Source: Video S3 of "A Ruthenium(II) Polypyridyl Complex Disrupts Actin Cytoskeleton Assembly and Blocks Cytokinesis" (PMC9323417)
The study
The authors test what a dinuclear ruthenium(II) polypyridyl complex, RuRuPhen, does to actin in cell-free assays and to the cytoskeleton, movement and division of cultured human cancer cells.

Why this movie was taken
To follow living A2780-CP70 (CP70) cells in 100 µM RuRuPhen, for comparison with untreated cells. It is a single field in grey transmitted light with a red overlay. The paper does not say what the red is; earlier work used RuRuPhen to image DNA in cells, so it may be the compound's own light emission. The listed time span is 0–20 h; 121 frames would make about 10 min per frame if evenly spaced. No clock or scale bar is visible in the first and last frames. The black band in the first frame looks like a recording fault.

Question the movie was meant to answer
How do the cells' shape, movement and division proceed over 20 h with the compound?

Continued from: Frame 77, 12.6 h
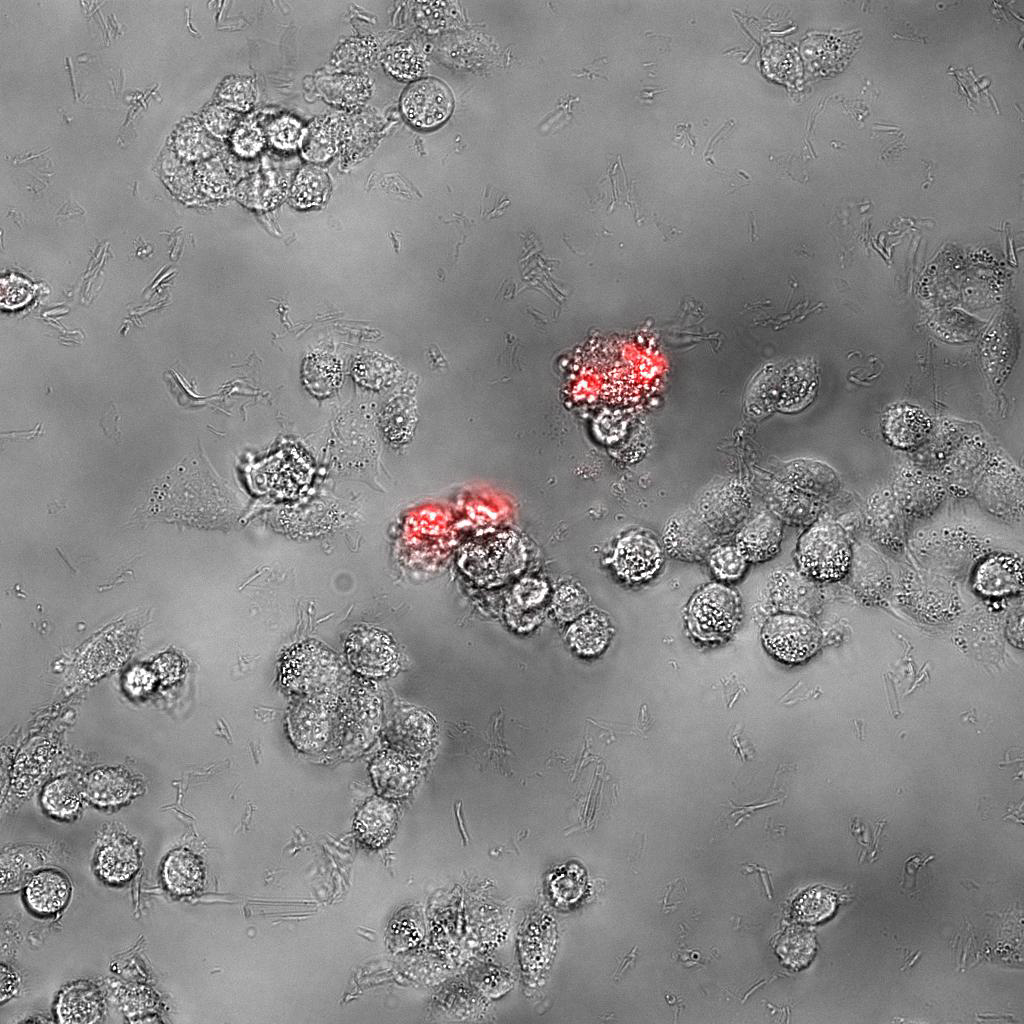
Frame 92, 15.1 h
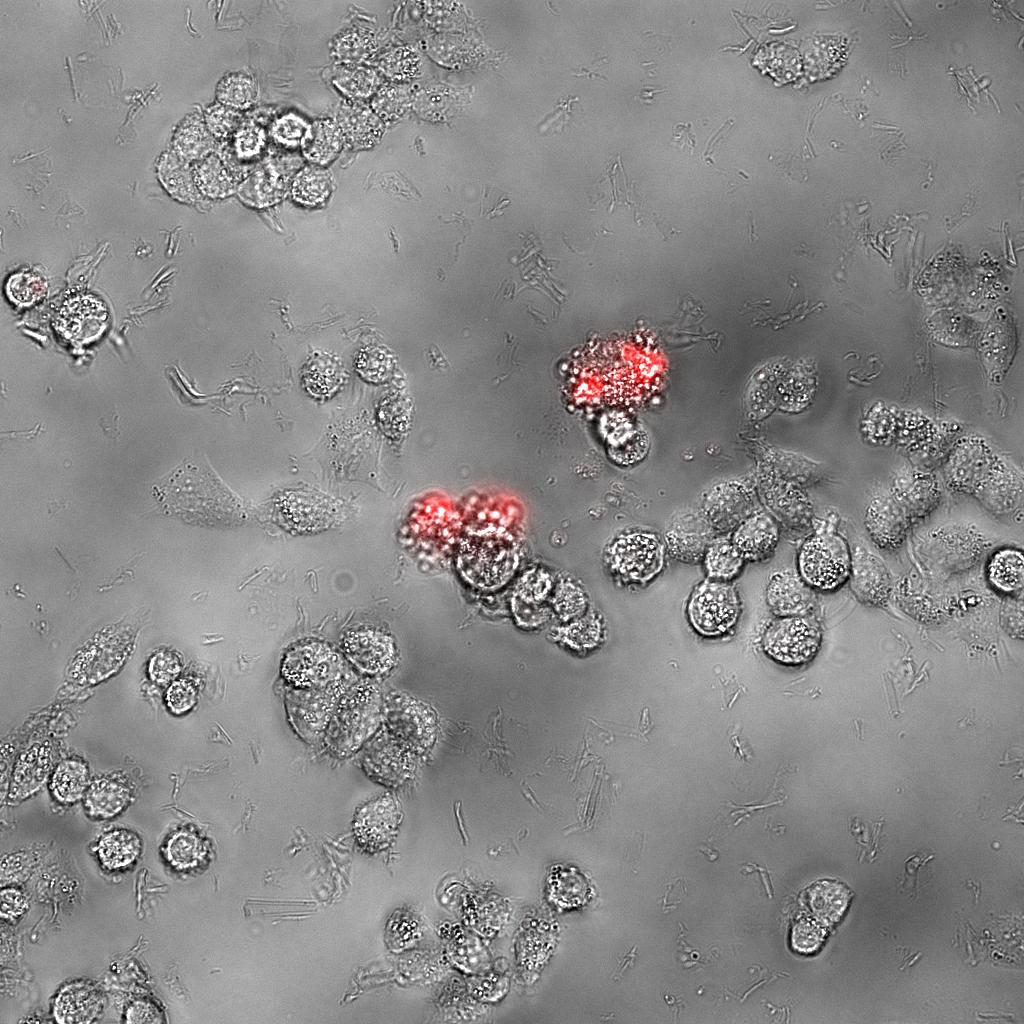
Division is still finishing at 13–15 h, so the cortex and contractile ring work in at least some cells. The rounded lower-left cell gives way to two less rounded cells at about 12.8 h. The smooth sphere beside the upper-left cluster and a round cell in the right-hand group are each two by 13.4 h. The first pair flattens, whereas the right-hand daughters stay compact and granular through 15.1 h.

Protrusion works better than spreading. The round cell beside the central group pushes out a spike at 13.9 h, then loses it, and the lower-right daughters swivel around each other but stay paired, so their grip remains weak.

The spiky cell leaves the flat left-hand pair, covers several cell widths by 14.6 h, then stops beside the left-edge cell. Active crawling remains likely, but its detour weakens any case for directed migration.

The dead central cells break into red beads, resembling late apoptotic fragmentation, and faintly red particles lie nearby. I see no lasting sign of new death in the lower group.

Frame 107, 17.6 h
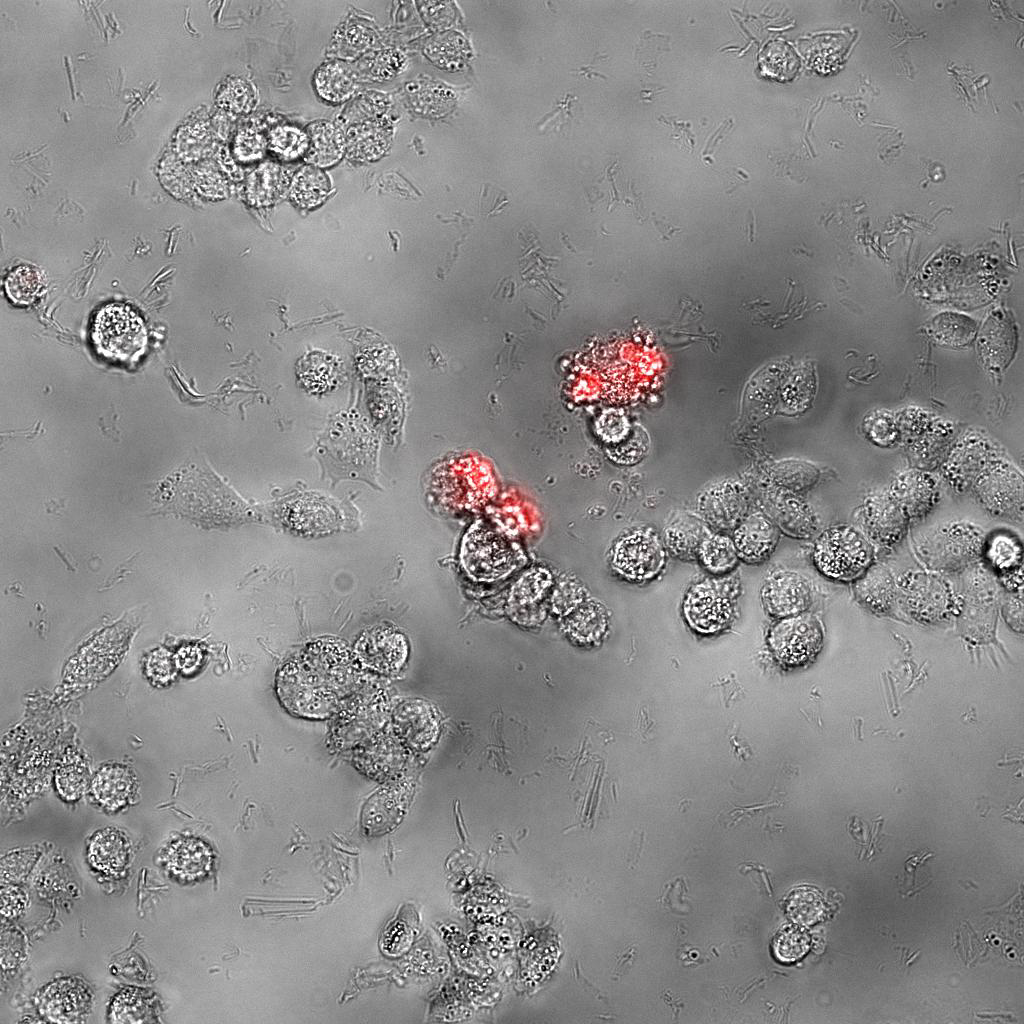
Cell shape change now dominates over division; I see no clearly completed cytokinesis in this interval. The spiky cell draws out into a tapered shape by 16.0–16.3 h and rounds into a bright-rimmed sphere by 16.8 h with far fewer spikes, so some of these were probably stuck rods that it has shed. It then pushes out a broad process at 17.3–17.5 h and rounds again by 17.6 h. Such quick switching shows active actomyosin and argues against mitotic rounding.

One cell at the right of the upper-left cluster becomes a smooth sphere by 17.5 h and may be entering mitosis.

Adhesion still differs between neighbours. The oval cell beneath the lower group elongates and reaches the cells above it, so it can extend and hold. The lower-right daughters keep swivelling without spreading, about ten hours or more after dividing, consistent with persistently weak substrate grip.

The dead, red-marked lobes swing from side by side to nearly stacked and partly back, probably loosely tethered and tugged by neighbours or fluid. The large round cell touching them stays largely unmarked, so contact alone does not transfer the signal. Dark vesicles stand out in many cells at 17.6 h, but a focus shift could explain that.

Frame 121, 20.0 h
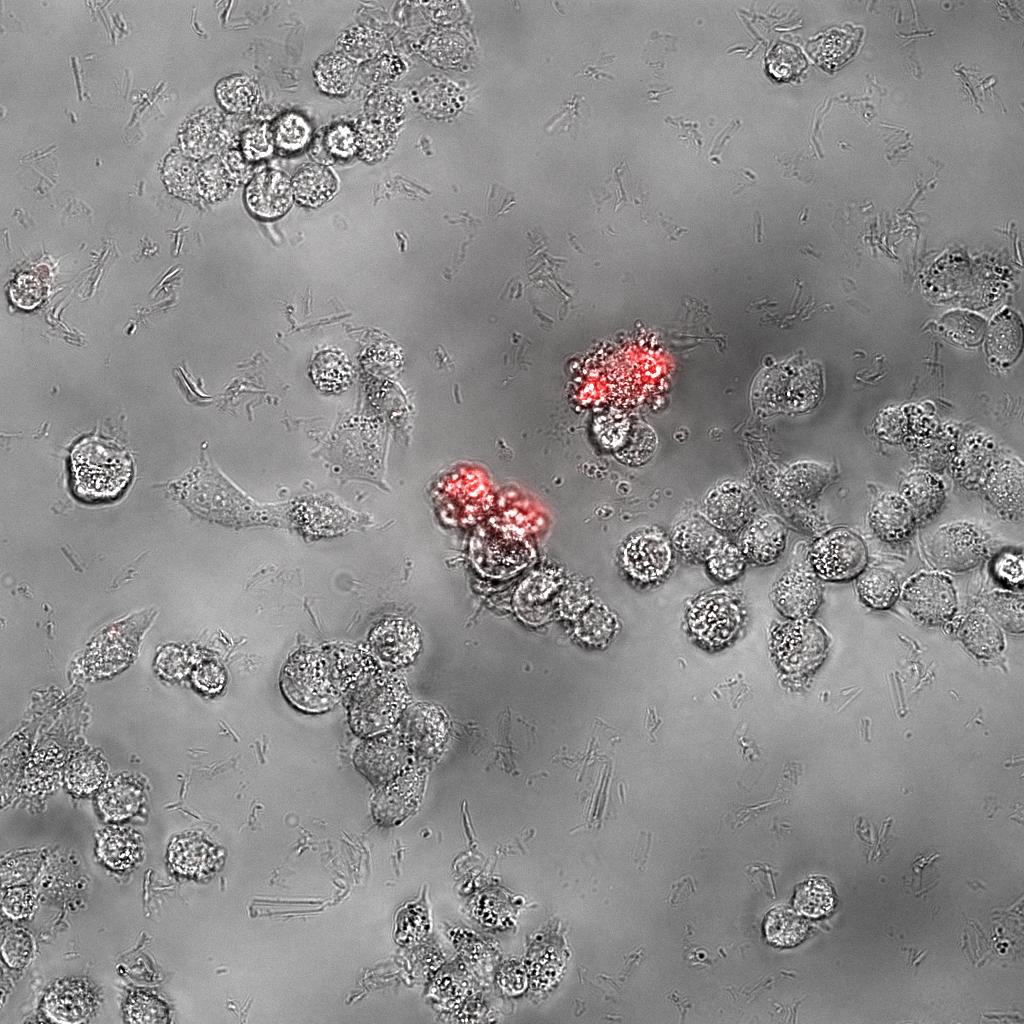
At least one late division probably still finishes. The smooth sphere at the right of the upper-left cluster enlarges by 18.0 h, and by 18.3 h a small bright round cell and a paler one stand in its place and remain there, so a contractile ring could still close. A cell at the base of the same cluster rounds into a sphere by 19.3 h. Its bright central band was already there before it rounded and lies along the cluster's rod-like tail, so I would not call it a metaphase plate.

The spiky cell is neither mitotic nor arrested. It alternates between round and drawn-out shapes, tapering at 17.8, 18.2 and 19.5 h, and moves about three cell widths between 18.0 and 18.3 h. Crawling with weak grip fits this, though rolling may add to its travel.

A round cell in the right-hand group draws out into a teardrop against its neighbour, while the lower-right daughters still swivel unspread.

Red stays mostly on dead bodies, with faint traces beside the left-edge cell and on an elongated left-hand cell. Over 20 h, division, protrusion and some spreading continue beside scattered deaths and weak adhesion. Actin is therefore not globally disabled, but a partial effect is possible.

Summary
These cells use one actomyosin system to spread, crawl, round up and divide, and in many of them it kept working. The 0.0 h frame is reliable only above its black band; below it repeats the 4.9 h picture, so I take 0.2 h as baseline, when most cells were compact. Some flattened by 1.8 h. I found at least two dozen divisions: five by 1.7 h, a wave at 4.7–6.2 h, more at 7.7–8.9 h, three at 12.8–13.4 h and then only one probable one, at 18.2 h. Respreading varied: left-hand cells flattened, while the lower-right daughters of about 6 h were still round at 20.0 h. One spiky cell crawled, carrying and dropping rods, and kept changing shape to the end. A few cells died. The elongated cell blebbed at about 1.4 h and turned red from about 3.7 h; a central-cluster cell blebbed at about 3.7 h and turned red at 6.7–7.6 h. Red stayed mainly on dead bodies, probably marking failed membranes.

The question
Shape stays mixed, with compact, spread and dying cells. Movement is limited for most cells, with one mobile exception. Division proceeds through rounding, probable metaphase, furrowing and two daughters, best seen at lower right from 5.2 to 6.1 h, but becomes rare after about 13.5 h. Two companion movies, almost free of red signal and without rods, are probably the untreated ones. Their cell-covered area rises from about 39 to 92% and from 72 to 96% of the field. Here it barely changes, from 33 to 36%, and in the other movie with rods and growing red from 40 to 49%. This fits treated cells that can divide but spread and expand poorly, and it agrees with the expected actin effect without proving it. Assignment of the movies, different starting densities, phototoxicity and few fields limit the claim.

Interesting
First, division and colony expansion come apart: about two dozen divisions add little covered area. I am confident of both facts; weak adhesion or poor protrusion is my inference. Live actin and paxillin imaging, and compound washout, would test it.

Second, two cells became red two to three hours after blebbing, around the time clear bubbles swelled. This suggests apoptosis followed by membrane rupture. I am fairly confident of the order, less of the cause. The related parent complex [(Ru(phen)2)2(tpphz)]4+, probably the same compound, is an imaging agent that targets nuclear DNA and has a 24 h IC50 of 138 µM in MCF-7 and above 200 µM in HeLa cells [PMC4285105]. Few deaths at 100 µM would fit, but unmarked living nuclei would not if it entered them readily. One cell in a probably untreated movie also carries weak red, so autofluorescence matters. Annexin V, an impermeant DNA dye and emission spectra would decide.

Third, the rods appear only in the two movies with growing red signal, so they may be precipitated compound. If so, the dissolved dose is below 100 µM and rods may hinder spreading. Filtering the medium or analysing the rods would test it.

